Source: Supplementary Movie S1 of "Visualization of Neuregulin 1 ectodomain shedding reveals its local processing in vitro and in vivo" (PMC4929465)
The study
The authors built N-CISSOR, zebrafish NRG1 (a transmembrane protein) with mCherry on its extracellular part and GFP on its intracellular part. Cutting off the ectodomain separates the two. They use it in cultured cells and zebrafish embryos.

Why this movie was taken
It tests the probe in live, serum-starved HEK293T cells transiently expressing N-CISSOR. Three panels, left to right: DMSO (solvent control); PMA (activator of protein kinase C); GM6001 (broad metalloprotease inhibitor, given 30 min beforehand) plus PMA. Labels with a plus sign name the additions; at the start only GM6001 is labelled, and DMSO and PMA are added during the movie. Colour is the mCherry/GFP ratio in 8 steps, red (high) to blue (low); brightness is GFP intensity. Widefield microscope, 60x oil objective, one image per minute. The clock runs 00:00 to 01:11, read as h:min from the imaging interval. No scale bar is visible in the frames seen.

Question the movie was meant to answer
Does the mCherry/GFP ratio change over time under each treatment, and if so, when and where in the cell?

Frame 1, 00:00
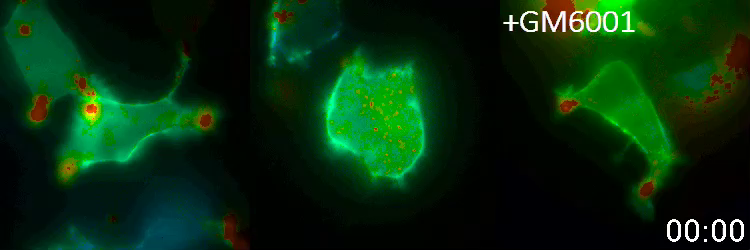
These HEK293T cells are making N-CISSOR, which travels through the secretory pathway to the plasma membrane with mCherry outside and GFP in the cytoplasm. In other work, metalloproteases of the ADAM family cut pro-NRG1 just outside the membrane, and PKC activation increases this shedding. Cutting should let the mCherry ectodomain diffuse away while the GFP stub stays behind, at least at first, so the ratio should fall at the surface. PMA tests whether PKC triggers this, GM6001 whether metalloproteases are needed, and DMSO controls for solvent and drift.

Before DMSO or PMA is added, probe has already reached the surface: GFP outlines the cell edges, and ratios over the cell bodies are intermediate to fairly low. In the cell awaiting PMA, the edge has a lower ratio than much of the interior, perhaps because some surface probe is already cut. The GM6001-treated cell has a somewhat higher ratio than the DMSO cell, which would fit blocked basal shedding, but expression varies between transfected cells, so each is best compared with itself. High-ratio spots inside the cell awaiting PMA, and larger patches at the tips of the other two, are probably endosomes or lysosomes, where acid dims GFP and mCherry survives.

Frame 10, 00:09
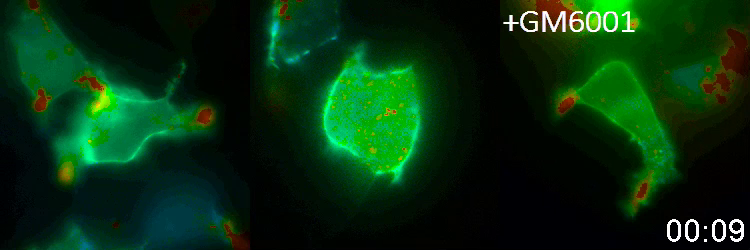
Neither DMSO nor PMA has been added yet, so these nine minutes show the resting probe. The cells hold their ratio roughly steady, with no sustained fall at the surface. Delivery of intact N-CISSOR and basal cutting are probably close to balance, or both are slow. The interior of the cell awaiting PMA ends slightly higher in ratio, a small drift within the stepped scale, while its edge stays lower.

The cells are alive and motile. The DMSO-control cell extends a faint sheet on the side below its neighbour and its thin upper process thins, while the GM6001-treated cell reshapes its lower arm. High-ratio spots in the cell awaiting PMA rearrange between minutes, as expected of trafficking vesicles.

At the control cell's contact with its neighbour, a patch loses its highest-ratio core and elongates. Its bright GFP weakens my acid-dimming explanation there; concentrated intact probe in secretory membranes is an alternative.

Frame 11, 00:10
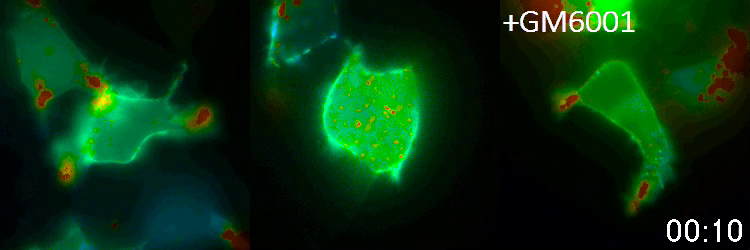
The cells are still at rest: neither DMSO nor PMA is labelled as added, and the surface ratio does not fall in any of the three. The edge of the cell awaiting PMA stays lower in ratio than much of its interior, and the GM6001-treated cell is almost unchanged, so basal cutting and delivery of intact N-CISSOR still look close to balance.

What moves is inside the cell awaiting PMA. Its high-ratio spots are redistributed: the central cluster persists but rearranges, while distinct spots appear elsewhere in the cell. Vesicle traffic can do this within a minute, but single spots cannot be followed at this interval, and a small focus change could also bring other vesicles into view. In the control cell, the patch near its lower tip gains a highest-ratio core, and the patch at the neighbour contact changes shape again. These one-minute changes are local, so I read them as trafficking or focus, not altered shedding.

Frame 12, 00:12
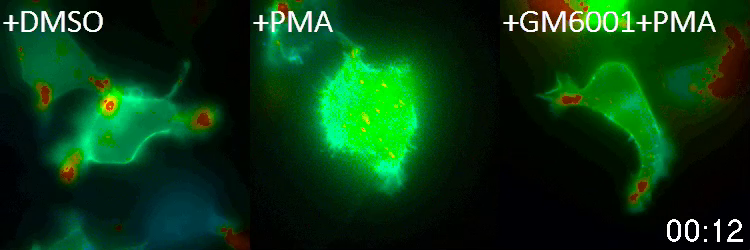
PMA has now reached its target cells, but N-CISSOR does not yet show a general loss of its mCherry ectodomain. Across most of the PMA-treated cell's body the ratio holds or edges up. The lower-ratio zone spreads inward from one flank, which could be early cutting, but could equally be surface membrane now seen face-on.

The clearer change is in cell shape. The smooth, sharp edge of the PMA cell becomes ragged with fine projections, and the GM6001-treated cell puts out spiky processes at its upper tip after PMA, while the DMSO cell largely keeps its outline. In other cells, PKC activation remodels cortical actin within minutes, so this is probably an early PKC response that does not need metalloproteases. A focus shift during addition is a serious alternative in the PMA panel: GFP brightens over the whole body, the edge line blurs and the neighbour changes too. It could also explain why fewer high-ratio vesicles are visible.

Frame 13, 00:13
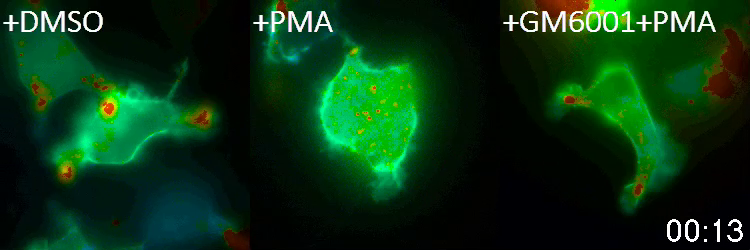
The PMA-treated cell is now pushing out membrane at its lower tip: a thin, ribbed sheet, smaller and blurred at 00:12 and absent at 00:10, spreads beyond the old edge. The sharp GFP membrane line and many high-ratio vesicles have returned and overall GFP has dimmed, so the ragged outline all round the cell at 00:12 was mostly a focus effect, but the tip sheet outlasts it and is probably a real protrusion driven by PKC.

The body shows a slightly lower mCherry/GFP ratio, with the lower step now patchy across the interior as well as along the edge. That is the direction expected if PKC-driven cutting has begun to release the mCherry ectodomain, but it is one step, within a minute, and coincides with a change of focal plane, so I would not call it shedding yet.

With GM6001 plus PMA, the upper tip's spikes give way to a compact, rounded end, the lower tip becomes lobed and a broad, thin sheet spreads along the lower flank, so this remodelling probably does not need metalloproteases. The sheet's ratio is below the body's, as expected of membrane holding little internal probe; the body is slightly lower than at 00:10 but no lower than at 00:12. The DMSO cell keeps its ratio, with only local changes near its neighbour.

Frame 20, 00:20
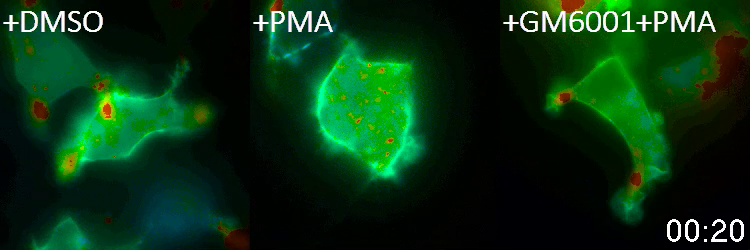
PKC activation is now visible mainly as cell-surface remodelling, while loss of the mCherry ectodomain remains small and regional. In the PMA cell, the sheet at the lower tip draws back as a new lobe grows from the adjacent flank from about 00:16, and the concave upper edge straightens. The GM6001-treated cell responds more strongly: its outline, already mobile before PMA, moves nearly twice as fast between images from 00:13 to 00:20 as before addition, with ruffles along its lower flank and lobes at both tips. The PMA cell's outline moves about a third faster than before, while the DMSO cell's slows. This is probably PKC-driven actin remodelling that does not need metalloproteases, and because the protrusions persist for minutes, focus does not explain them.

The PMA cell's lower-ratio zone becomes more continuous on one flank, but the opposite side holds. This fits slow early cutting, yet the zone has few vesicles, so it may simply contain less intact intracellular probe. High-ratio vesicles keep moving but persist. Body ratios in the DMSO and GM6001 cells hold or edge up, while the DMSO cell's tip patches weaken, probably through trafficking or focus.

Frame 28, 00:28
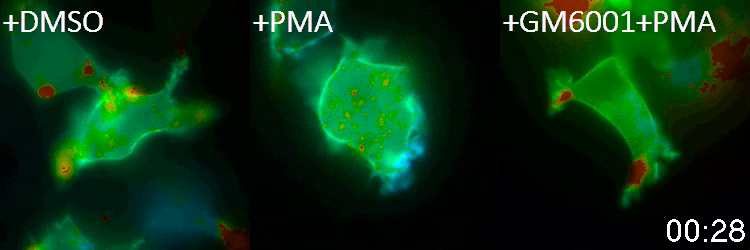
The PMA-treated cell now probably sheds the mCherry ectodomain, most clearly in its ruffling membrane. The protrusions on its lower flank had a ratio close to the rest of the edge at 00:20. They begin to drop at about 00:23 and reach the lowest steps seen in this cell by 00:28, as the ruffles spread along that flank. More gradually, the lower step spreads over most of the cell body, so my regional reading at 00:20 no longer holds. High-ratio vesicles persist but look sparser.

Protrusions are mostly surface membrane, so they may show loss of mCherry with little dilution by intact intracellular probe; faster local cutting is also possible. Thin, moving membrane can distort a ratio, but the GM6001-treated cell also ruffles after PMA without a comparable fall, and its body largely holds. That favours metalloprotease cutting, separable from the shape change. The DMSO cell's body shows no similar decline; its contact patch loses its high-ratio core, probably through trafficking or focus.

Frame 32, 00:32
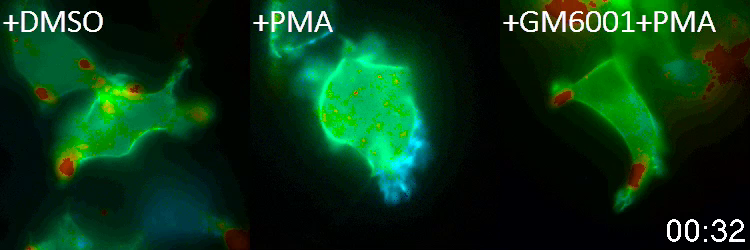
PMA keeps the shed-probe signal in the ruffles and extends it, so loss of the mCherry ectodomain looks sustained rather than a passing distortion of moving membrane. The low-ratio ruffles now form a nearly continuous fringe up one flank, and the upper shoulder, still close to the edge ratio at 00:28, has joined them. The body changes more slowly: the lower step persists and patches of higher ratio shrink mainly beside the ruffles. The smooth opposite edge stays above the ruffle ratio. Membrane proteins should partly mix over minutes, so this contrast probably reflects intact intracellular probe blurring into the edge signal, though local cutting remains possible.

High-ratio vesicles keep moving, with many now toward the smooth side, so an intact or acid-dimmed internal pool remains. GFP brightens at 00:32, probably through focus.

With GM6001, the upper spikes withdraw and the lower tip keeps ruffling, without a comparable fall. The DMSO body also holds; its contact patch regains a high-ratio core, supporting trafficking or focus there.

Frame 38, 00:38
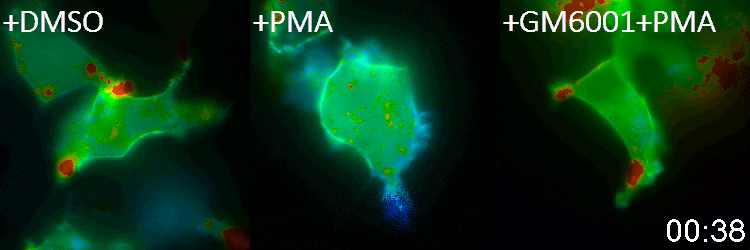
The PMA-treated cell keeps losing mCherry ectodomain at its surface, and the lowest ratios now appear in a thin membrane extension at its lower tip. Lowest-step pixels first cluster there around 00:34 and fill much of the extension by 00:36 to 00:38, as the cell narrows behind it into a neck. This fits cut probe dominating membrane that holds few vesicles. The extension is dim and speckled, so little mCherry above background could exaggerate the drop.

A second protrusion is joining in. At the upper end, dim lobes spread toward the neighbouring cell, and between 00:32 and 00:38 about two-fifths of this membrane steps down in ratio. So the fall is not limited to the lower flank. The flank ruffles meanwhile draw back to a narrower fringe but stay low, so the low ratio does not depend on ongoing spreading. Short stretches of the lower smooth edge also drop. In the body, higher-ratio patches shrink, while vesicles rearrange toward the middle and persist.

With GM6001, the lower tip keeps remodelling while the body ratio largely holds. The DMSO body edges up and its contact patch enlarges, so a shared downward drift is unlikely.

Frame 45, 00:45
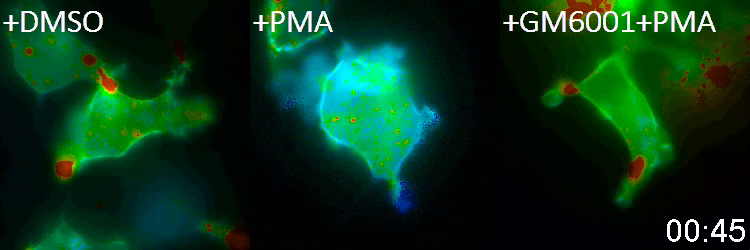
Loss of the mCherry ectodomain now reaches the whole visible surface of the PMA-treated cell, not just its ruffles. From about 00:40 the smooth edge steps down toward the ruffle ratio, and by 00:45 much of its bright rim matches. Cutting in the ruffles alone, without mixing, would not explain this; cutting across the surface, or spread of cut probe through the membrane, would.

The upper lobes facing the neighbour complete their fall, with nearly all their membrane at the lower steps by 00:44. From 00:41 to 00:45, low-ratio membrane at the upper end grows brighter in GFP and covers part of the cell body, probably as folded or overlapping surface. Low ratio in bright membrane cannot be blamed on weak signal, unlike the speckled lowest-step pixels in the dim flank lobe and shrinking lower tip. Elsewhere in the body, lower-ratio pixels spread as a mosaic, while high-ratio vesicles keep rearranging and persist, so an internal pool is still spared.

With GM6001, the upper tip pushes out a new lobe after 00:43, yet the body ratio holds: the cell stays motile without comparable shedding. The DMSO body rises further as its contact patch narrows, moving opposite to the PMA cell.

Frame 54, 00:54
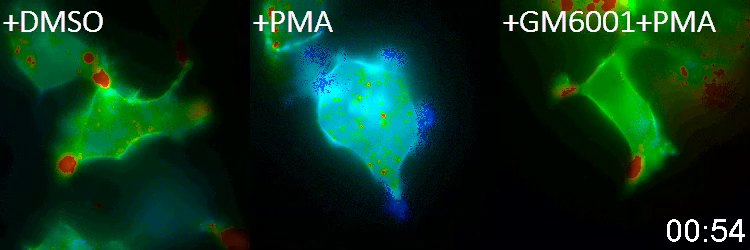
PMA has now shifted N-CISSOR across nearly the whole cell toward the cut form, not just at the edge. The lower-ratio mosaic of 00:45 fuses across the body, mostly after 00:49, leaving by 00:54 scattered higher-ratio patches and vesicles. Widefield light includes the surface above and below the cytoplasm, so continued cutting there would lower the body ratio; intact probe leaving internal stores and being cut on arrival may add to it. The apparent speed-up may only be many pixels crossing one colour step.

The lowest step also enters bright membrane at the upper flank, from a few pixels at 00:48 to a dense cluster by 00:53, so dim signal cannot explain it all. The outer lobes fill with it too, less securely because they are faint. Vesicles keep moving and stay high, so that pool remains spared.

With GM6001, the new upper lobe withdraws while the lower flank ruffles, yet the body ratio holds. The DMSO body keeps the higher ratio it has reached, with only minute-to-minute flicker in its middle.

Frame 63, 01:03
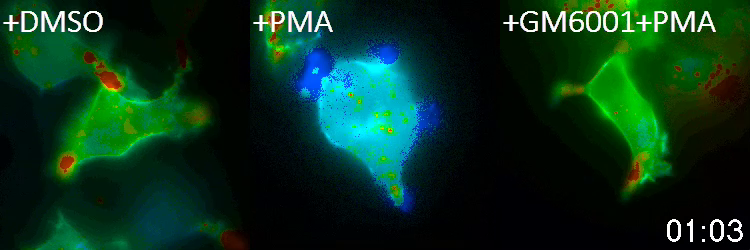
PMA-driven loss of the mCherry ectodomain continues, and the outer lobes now give its firmest evidence. The two upper lobes, faint and speckled at 00:54, fill in from about 00:57 and are smooth, solid, rounded bodies at the lowest step by 01:03. Noise in dim membrane, my earlier reservation, therefore no longer explains them well. Their rounding could be ruffles folding up or blebs forming. Thickening would also put more cut, GFP-bearing probe in view.

The body changes less, having mostly stepped down already. Remaining higher-ratio patches thin out, and lowest-step pixels scatter over the upper shoulder by 01:03, while those near the bright centre come and go. High-ratio vesicles move and merge in view but persist, so an internal pool is still spared.

With GM6001, both tips extend and withdraw lobes and the lower flank ruffles, while the body holds. The lower-tip lobes at 00:57 and 01:01 have about the same ratio as those of 00:15 to 00:21, so they show no accumulating loss. The DMSO cell's middle dips briefly around 01:01 and recovers by 01:03, while its body keeps its raised ratio.

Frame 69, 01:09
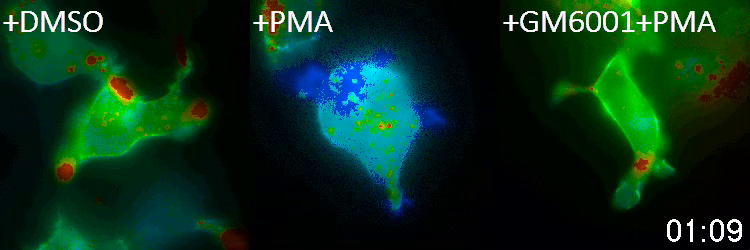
PMA-driven loss of the mCherry ectodomain now deepens over part of the cell body. Scattered lowest-step pixels on the upper shoulder gather into a patch by 01:05, loosen at 01:06, then spread into a broad, mottled area from 01:07 to 01:09. It grows beside the low-ratio lobes and holds few high-ratio vesicles, so it is probably surface rich in cut probe, perhaps ruffles or blebs lying over the body, with little intact internal probe beneath. GFP carrying the released intracellular domain in the nucleus is conceivable, but the patch's shifting outline argues against that. The lobes dim and blur while staying low, and vesicles regroup toward the middle and persist.

With GM6001, the lower tip pushes out a rounded lobe between 01:07 and 01:09, whose ratio is below the body's but above that of the PMA lobes. It is close to that of the lobes this cell made at 00:15 to 00:21, so it does not report a late loss; thin membrane holding little internal probe probably explains it, though some residual cutting cannot be excluded. The DMSO body stays at its raised ratio, apart from flicker in its middle, while its tip patches strengthen.

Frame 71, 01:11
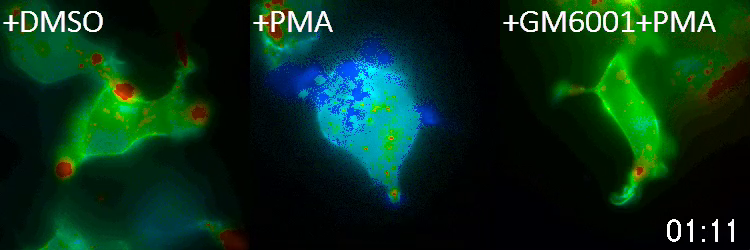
PMA leaves its cell with most visible N-CISSOR in the low-ratio, cut form, but the last two minutes show no clear further loss. The lowest-step patch on the upper shoulder widens at 01:10, then breaks into islands by 01:11, some nearer the cell's middle, and ends no larger than at 01:09. This region probably sits near a colour boundary, with ruffles or vesicles shifting it either way. The outer lobes change shape but stay lowest. High-ratio vesicles now lie more along the route to the lower tip, so an internal pool of intact or acid-dimmed probe still persists.

With GM6001, the rounded lower lobe collapses into folded sheets by 01:10 and a curled ruffle by 01:11, so this tip stays as restless as it was before PMA. These folds stay below the body ratio, as expected of membrane with little internal probe, though residual cutting remains possible. The GM6001 body ends at about its starting ratio and the DMSO body clearly above its own, so neither follows the PMA cell. That supports PKC-stimulated, metalloprotease-dependent shedding in these cells.

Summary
N-CISSOR carries mCherry outside the cell and GFP inside. Cutting near the membrane lets mCherry diffuse away while GFP stays at least for a time, so the ratio falls. From 00:00 to 00:10 the cells held roughly steady, probably with slow basal cutting balanced by delivery of intact probe.

PMA was present by 00:12, and new membrane sheets were spreading by 00:13, when any ratio fall was small. From about 00:23 the PMA cell's flank ruffles dropped in ratio, and from about 00:32 its upper lobes did too. The smooth edge followed, mostly from 00:40, and by 00:54 nearly the whole body had stepped down. Lobes at the lowest step were solid by 01:03, the lowest step spread over the upper body from 01:03 to 01:09, and 01:09–01:11 showed no clear further loss. High-ratio vesicles persisted, probably as an internal pool out of the protease's reach.

The GM6001-treated cell ruffled more strongly just after PMA. Its body dipped slightly then, recovered, and ended at about its starting ratio. The DMSO cell's body rose: pixels at the higher steps went from about a fifth at 00:10 to about three quarters at 01:11, perhaps through GFP bleaching or continued delivery of intact probe. PKC therefore probably drives metalloprotease-dependent shedding.

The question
The movie answers this clearly for the main cells, but only partly for the cause and the exact site of cutting. With PMA the ratio falls about 10 minutes after addition, first in ruffles (00:23–00:32), then along the smooth edge (mostly from 00:40) and across the body (00:54), and stays low to 01:11. With DMSO the ratio rises, and with GM6001 plus PMA it shows no lasting fall. The drift seen with DMSO is opposite to the PMA response and cannot have produced it.

One main cell per treatment, starting from different ratios, cannot show variability. The PMA cell's neighbour, mostly out of view, shows no lasting fall. The same paper's Movie S3 has two panels given PMA: in one the ratio falls from about 00:20 and levels off near 00:40, in the other it largely holds. Those frames do not name the constructs. Other work agrees on mechanism: in rat neurons, stimulated NRG1 release is blocked by GM6001, and shedding of type II NRG1 needs PKC and ADAM17 or ADAM9 (PMC5370147). Stepped colours, focus shifts and widefield blur limit timing and location, and the ratio alone does not prove cutting.

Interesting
1. Ruffles lose ratio before the smooth edge. Proteases may act faster there, or thin membrane may simply hold less intact internal probe; under GM6001, too, lobes read below the body. I am confident of the order in this cell, but not of the cause. TIRF or confocal imaging with an uncleavable N-CISSOR and a membrane marker would separate these.

2. Remodelling and shedding come apart. Ruffling precedes the clear ratio fall and rises under GM6001, where outline movement nearly doubled in the first minutes after PMA before returning close to its earlier level. In Movie S3, likewise, the cell that ruffles most holds its ratio. PKC probably reaches actin without metalloproteases, although these cells were already motile and few are seen. Blocking actin assembly during PMA would test whether shedding needs ruffling; a PKC inhibitor should stop both.

3. High-ratio vesicles persist while the surface ratio falls. They could hold intact probe awaiting delivery, or degradative compartments where acid dims GFP. Their persistence is clear, their identity is not. Golgi, endosome and lysosome markers, with acid neutralisation, would distinguish them; blocking secretion would show whether they resupply the surface.

